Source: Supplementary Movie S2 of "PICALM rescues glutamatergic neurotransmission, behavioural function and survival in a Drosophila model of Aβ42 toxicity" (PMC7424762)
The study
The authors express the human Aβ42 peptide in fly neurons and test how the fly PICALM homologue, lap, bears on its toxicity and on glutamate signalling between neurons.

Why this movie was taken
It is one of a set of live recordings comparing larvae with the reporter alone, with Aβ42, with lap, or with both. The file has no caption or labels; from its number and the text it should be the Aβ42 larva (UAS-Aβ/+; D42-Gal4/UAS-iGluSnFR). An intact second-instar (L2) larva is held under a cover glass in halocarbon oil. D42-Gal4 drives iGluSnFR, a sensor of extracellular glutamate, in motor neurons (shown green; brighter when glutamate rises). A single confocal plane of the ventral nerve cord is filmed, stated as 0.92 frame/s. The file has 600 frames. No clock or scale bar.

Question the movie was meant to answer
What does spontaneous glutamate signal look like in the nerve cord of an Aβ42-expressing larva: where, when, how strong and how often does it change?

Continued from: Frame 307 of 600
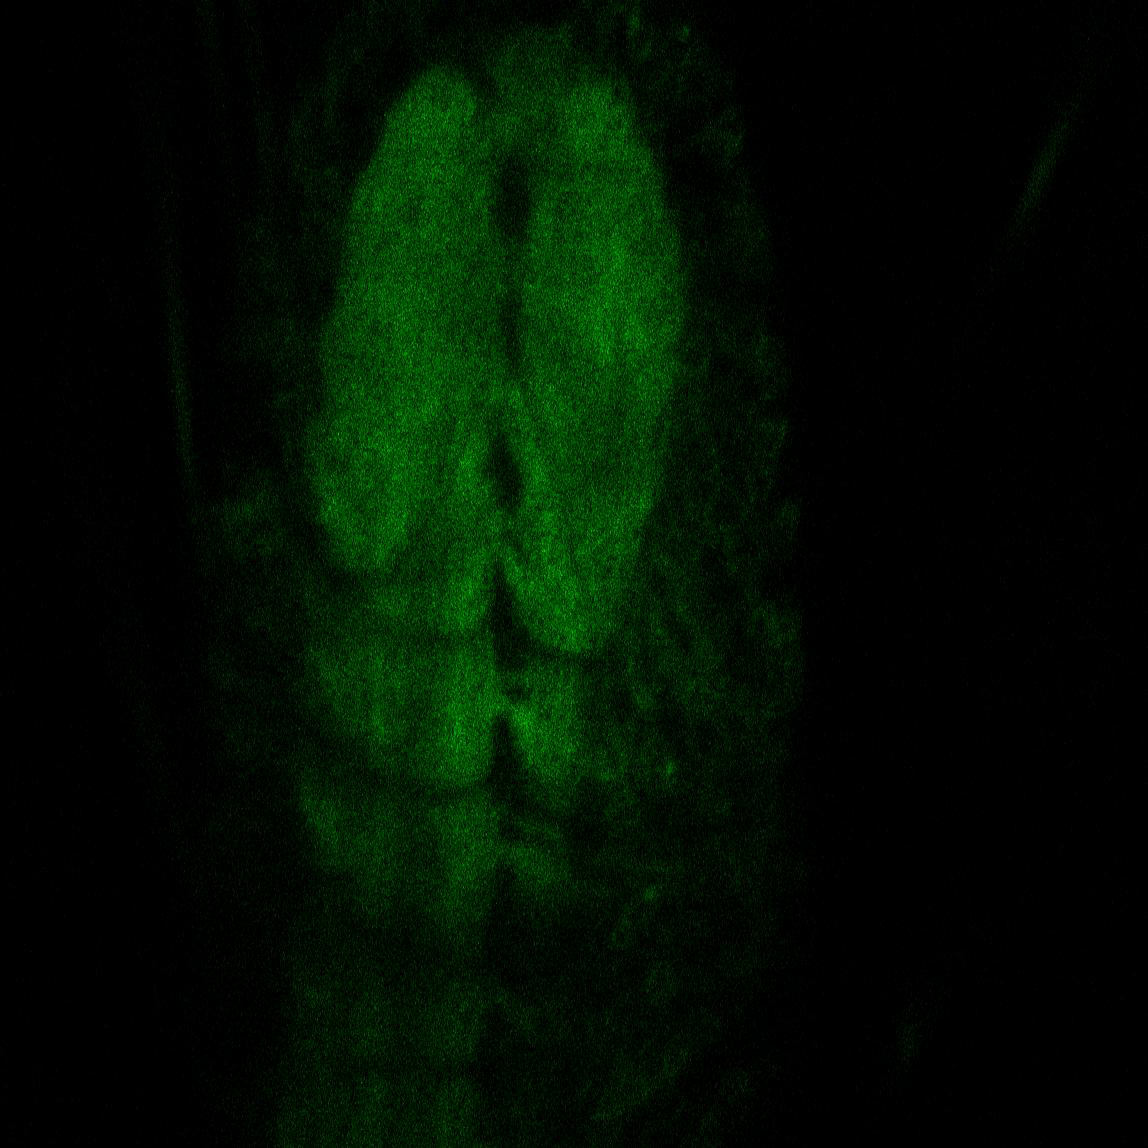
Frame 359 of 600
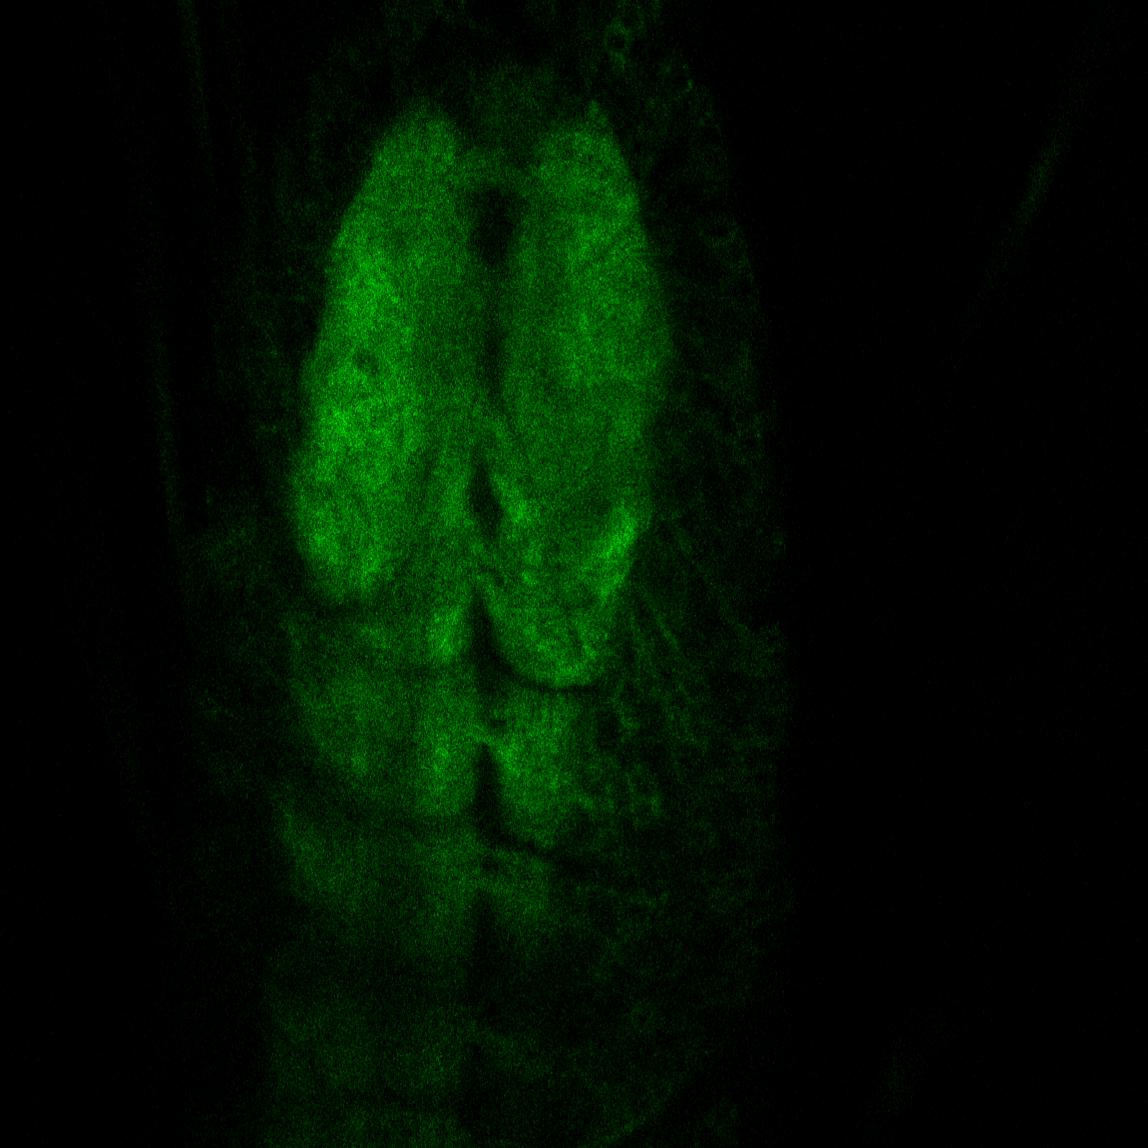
After a mostly quiet stretch, glutamate waves resume from the rounded tip along the cord. Through 337 the columns stay diffuse apart from a faint, brief rise around 321, while the cord is jerked toward its tip near 310, 316 and 329 without lighting up.

At 339 the tip neuropil brightens on both sides. The outer half of one column and a rim on the other follow at 342, the next lateral patch is brightest at 343, and the far segments brighten at 344 to 346. Segmental interneurons recruited in sequence explain this order, the direction of forward crawling if the tip is posterior. At 349 to 351 the cord moves and blurs, so a body-wall contraction may have come with the wave, though muscles are not visible.

The neuropil is sharp and dim again by 352 to 356, so the two bouts are separate events. The next begins at the tip at 357, reaches the nearest lateral patch at 358 and the following one by 359, when that column is lit along a long stretch. The medial neuropil changes much less. Release appears stronger on one side, although an oblique plane could exaggerate the asymmetry.

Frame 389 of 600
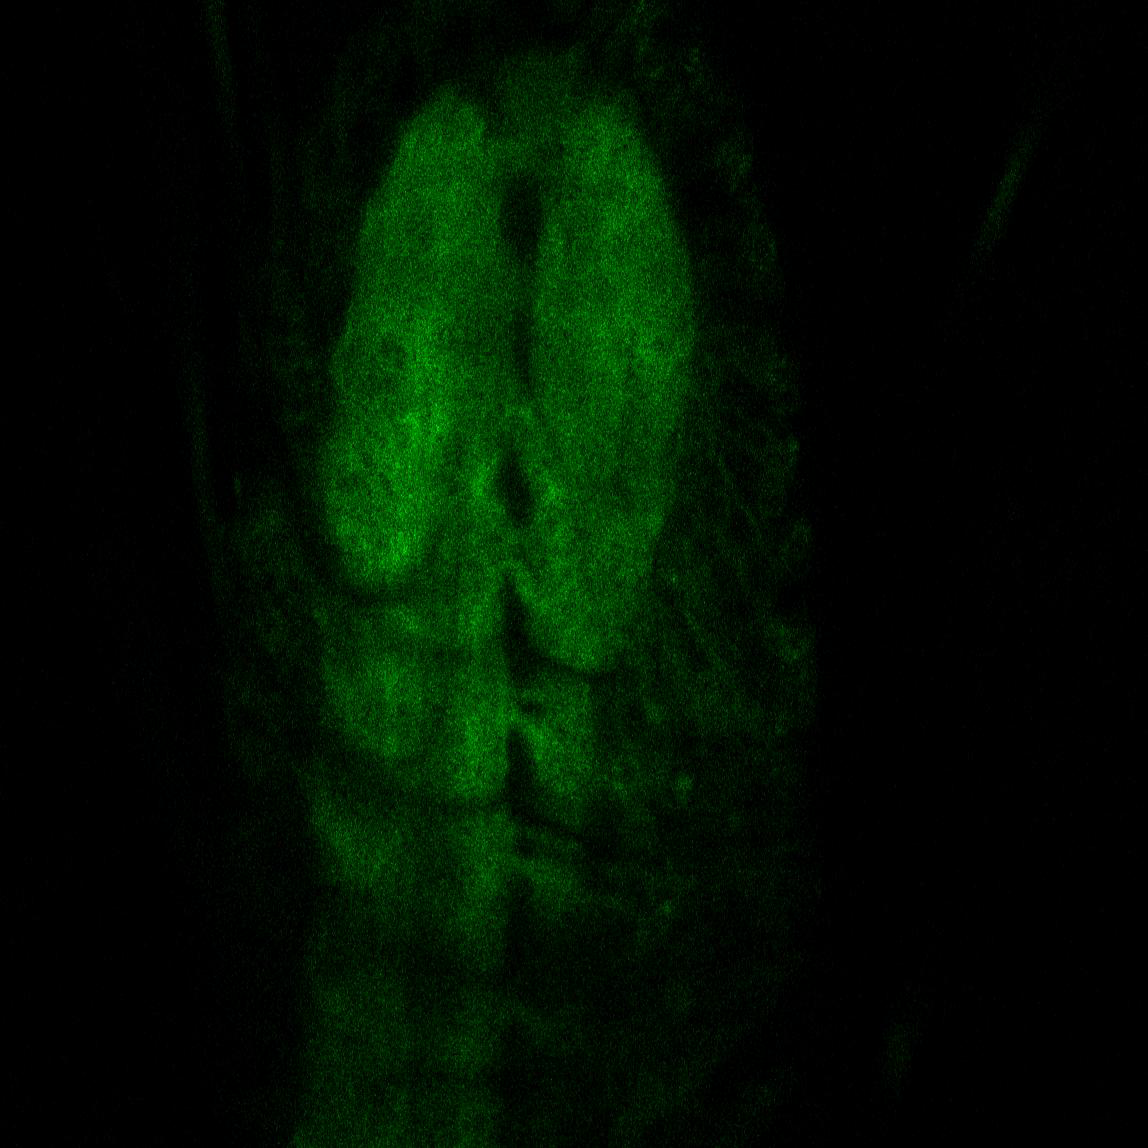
Glutamate release again sweeps along the cord away from the rounded tip: the wave under way at frame 359 completes and another follows. The patch farther along one column peaks at 360, with the opposite rim, and the neuropil beyond it brightens at 363 to 364; all of it is dim by 369. At 374 the neuropil nearest the tip brightens on both sides, the first lateral patches light up at 375 to 376, the familiar patch and rim at 379 to 380, and the far sites last, up to 386.

The repeated order favours segmental interneurons being recruited in sequence, the direction of forward-crawling waves in other work if the tip is posterior. The tip rise at the start fits its being where each forward wave begins. The second run is slower, taking about five frames between patches that the first crossed in two.

The cortical outlines change a little during each run, so movement-linked focus changes could add to the broad brightening, but not readily to the stepwise order. At 388 the cord starts to move. By 389 focal signals have mostly subsided, without glutamate build-up.

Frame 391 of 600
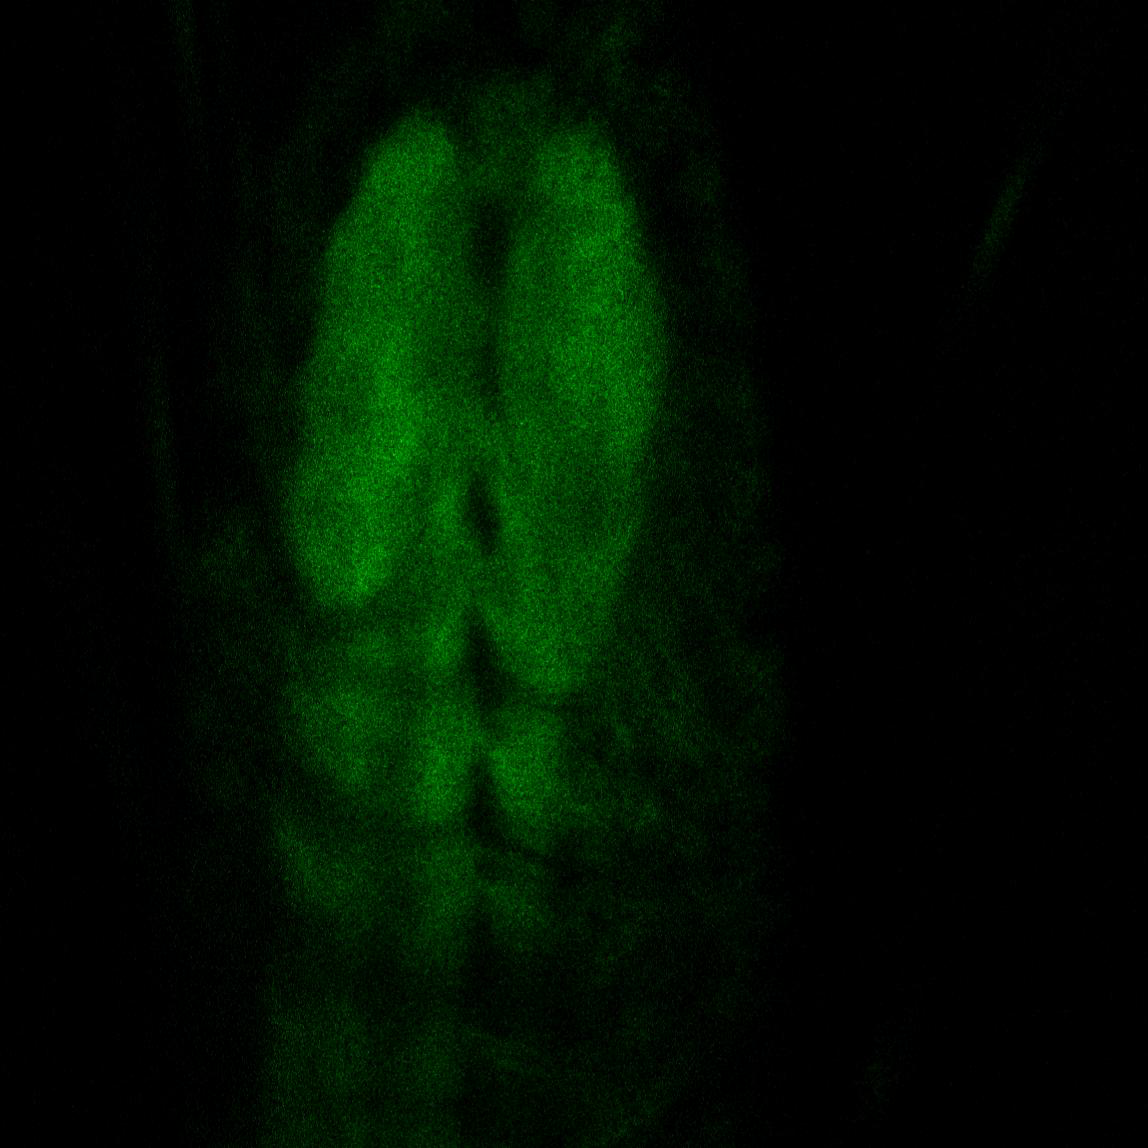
The larva probably moves its body again, shifting the nerve cord sideways and slightly away from its rounded tip, with no clear new glutamate pulse. Most of the displacement has happened by 390, when the midline gaps and commissures blur. By 391 the columns are sharper but the cortical mesh stays faint and the fine rims around the midline gap are less distinct, so the plane now cuts slightly different tissue. The broad, softer brightness in the outer half of one column at 391 is therefore not good evidence of release.

The movement comes within several seconds of the second apparent wave. The circuit may have driven a body-wall contraction that tugged the cord, but muscles are not visible and one coincidence cannot establish that link. The neuropil keeps a similar diffuse level, so nothing here suggests lingering glutamate after the two waves.

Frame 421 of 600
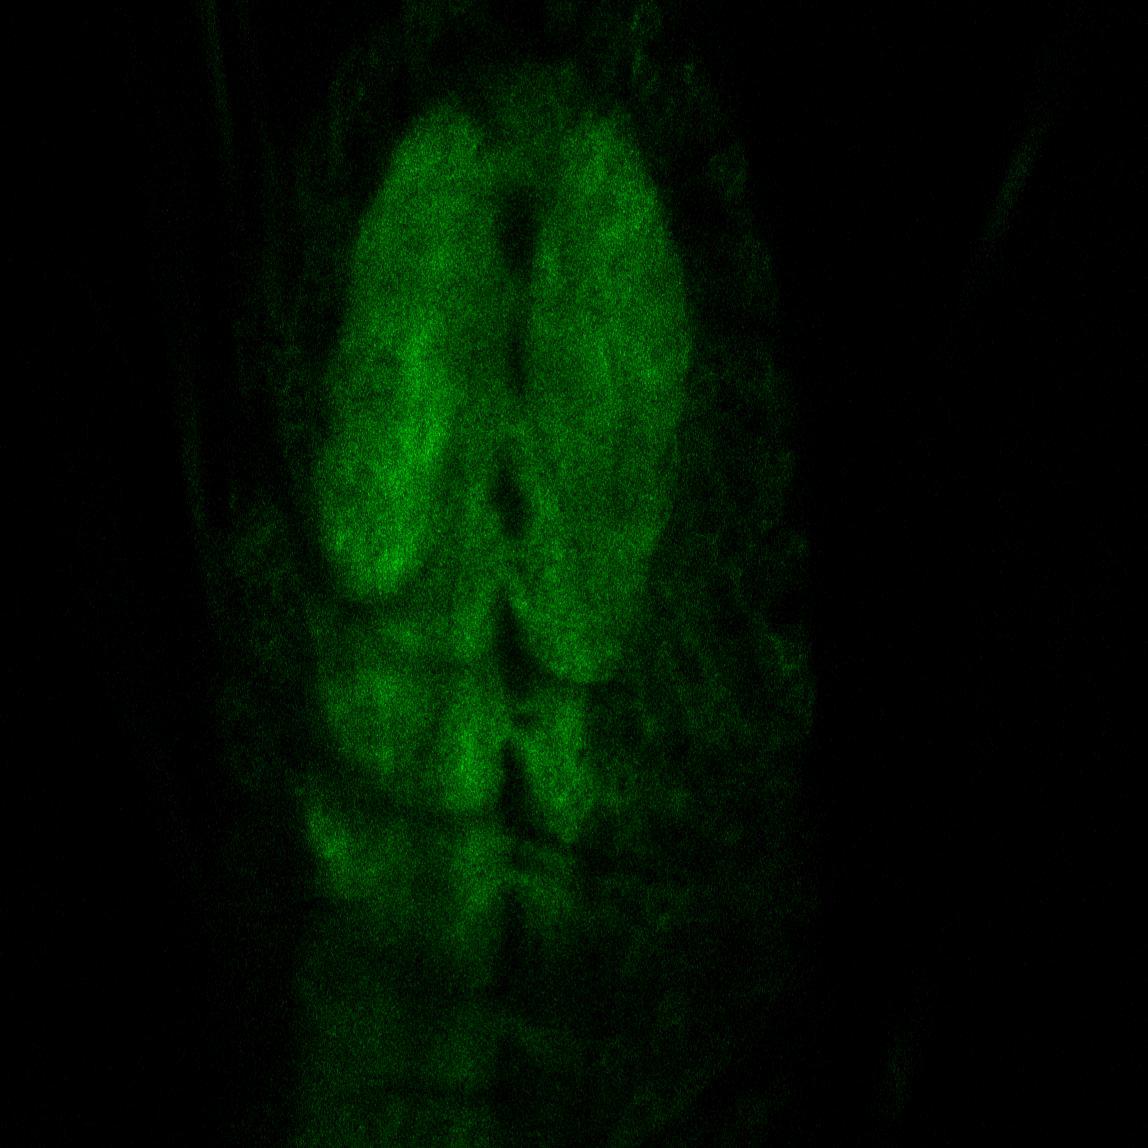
A glutamate wave starts from the tip and fails, then a second runs slowly to the far segments. After the body movement the tip neuropil brightens on both sides at frames 393 to 394 and the nearest lateral patch by 395, with a weak opposite rim at 396, but the signal fades by 398 to 400 without going farther.

At 402 the same patch lights again and the next one follows by 404. Activity then lingers there through 411, as one column stays lit over a long stretch. It moves on to the third patch and opposite rim at 414, the far ends of both columns at 416, and an outer patch beyond the next dark band at 421. Crossing to the third patch takes 12 frames, where most earlier waves needed two to five. Segmental interneurons may be recruited late, or the wave may stall and restart; the cord also shifts slightly at 412 to 413. It shifts and softens by 421, making the last step less certain.

A streak in the brighter column stays up from 402 to 421. It rises just as the plane shifts, so sensor-rich membrane coming into this plane could explain it as well as prolonged release; it does not establish an Aβ42 effect.

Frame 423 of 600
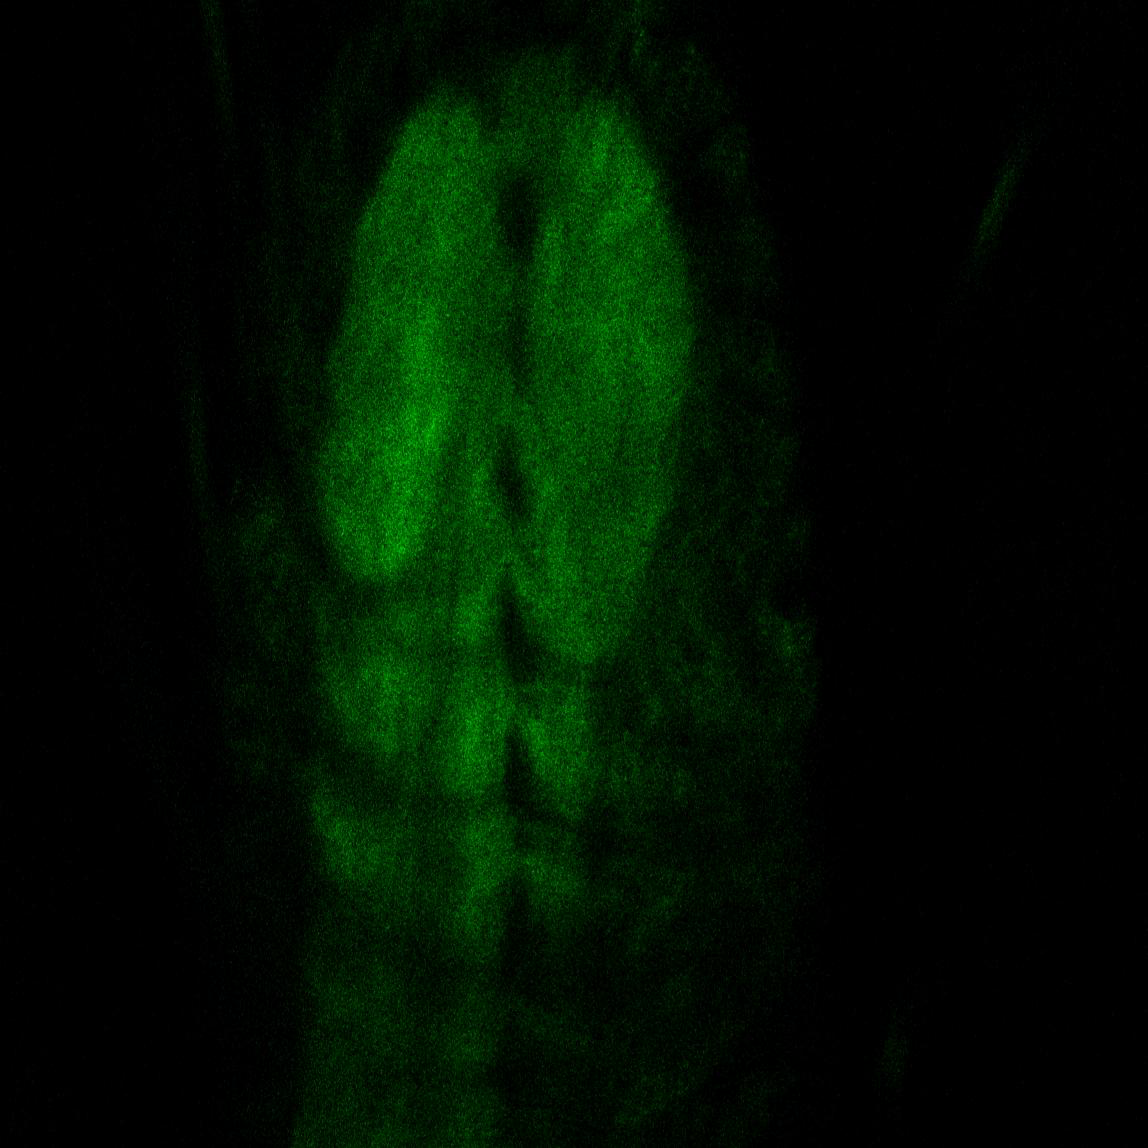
The larva probably makes another body movement as the slow wave ends, with no clear new glutamate pulse. The cord sharpens briefly at 422, bringing back the cortical mesh and crisp commissures, then slides toward its rounded tip and blurs by 423. Columns, midline gaps and dark bands move together, so tissue is being displaced. Movements also followed the waves at 339 to 346 and 374 to 386, which modestly supports the idea that these waves belong to bouts of motor output. The muscles remain unseen, however, and the cord moved several times in quiet spells too.

The outer patch beyond the dark band is still present, but weaker, in the sharper plane at 422. Blur alone therefore did not create it, and release there is a little more credible. Its broader, fainter look at 423 could be clearance or defocus.

The streak in the brighter column persists through both changes of plane, outlasting most earlier pulses. Prolonged glutamate or dense sensor-bearing membrane both remain possible.

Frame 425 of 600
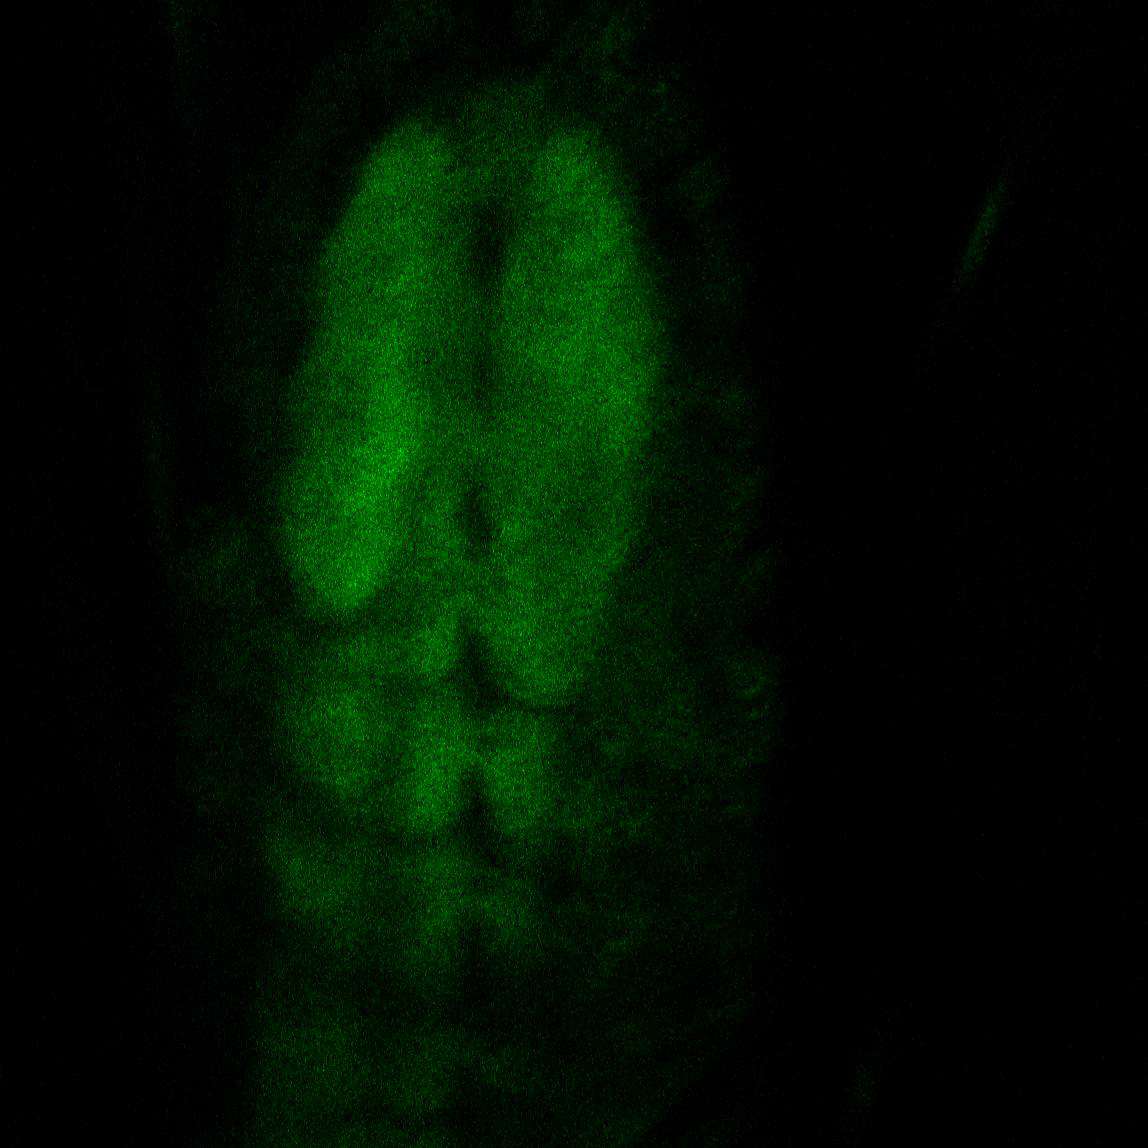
The larva is probably still moving, and the nerve cord now recoils: after sliding toward its rounded tip at 423, it returns away from the tip and sideways by 425, with no clear new glutamate pulse. The cord barely changes position at 424, yet the fine rim beside the midline gap softens, so the tissue probably shifts in depth before the larger displacement at 425. Both columns, the midline gaps and the dark bands then move together, as expected if the body wall or gut is pushing the whole cord.

The outer patch beyond the dark band fades further, which fits glutamate clearance after the slow wave, though defocus could contribute. The streak in the brighter column moves with the tissue and stays bright, only broader and softer. This fits a fixed sensor-rich tract or dendritic region, but lingering glutamate at the same site would look alike. The mild lateral brightness in the opposite column at 425 is too entangled with the plane change to count as release.

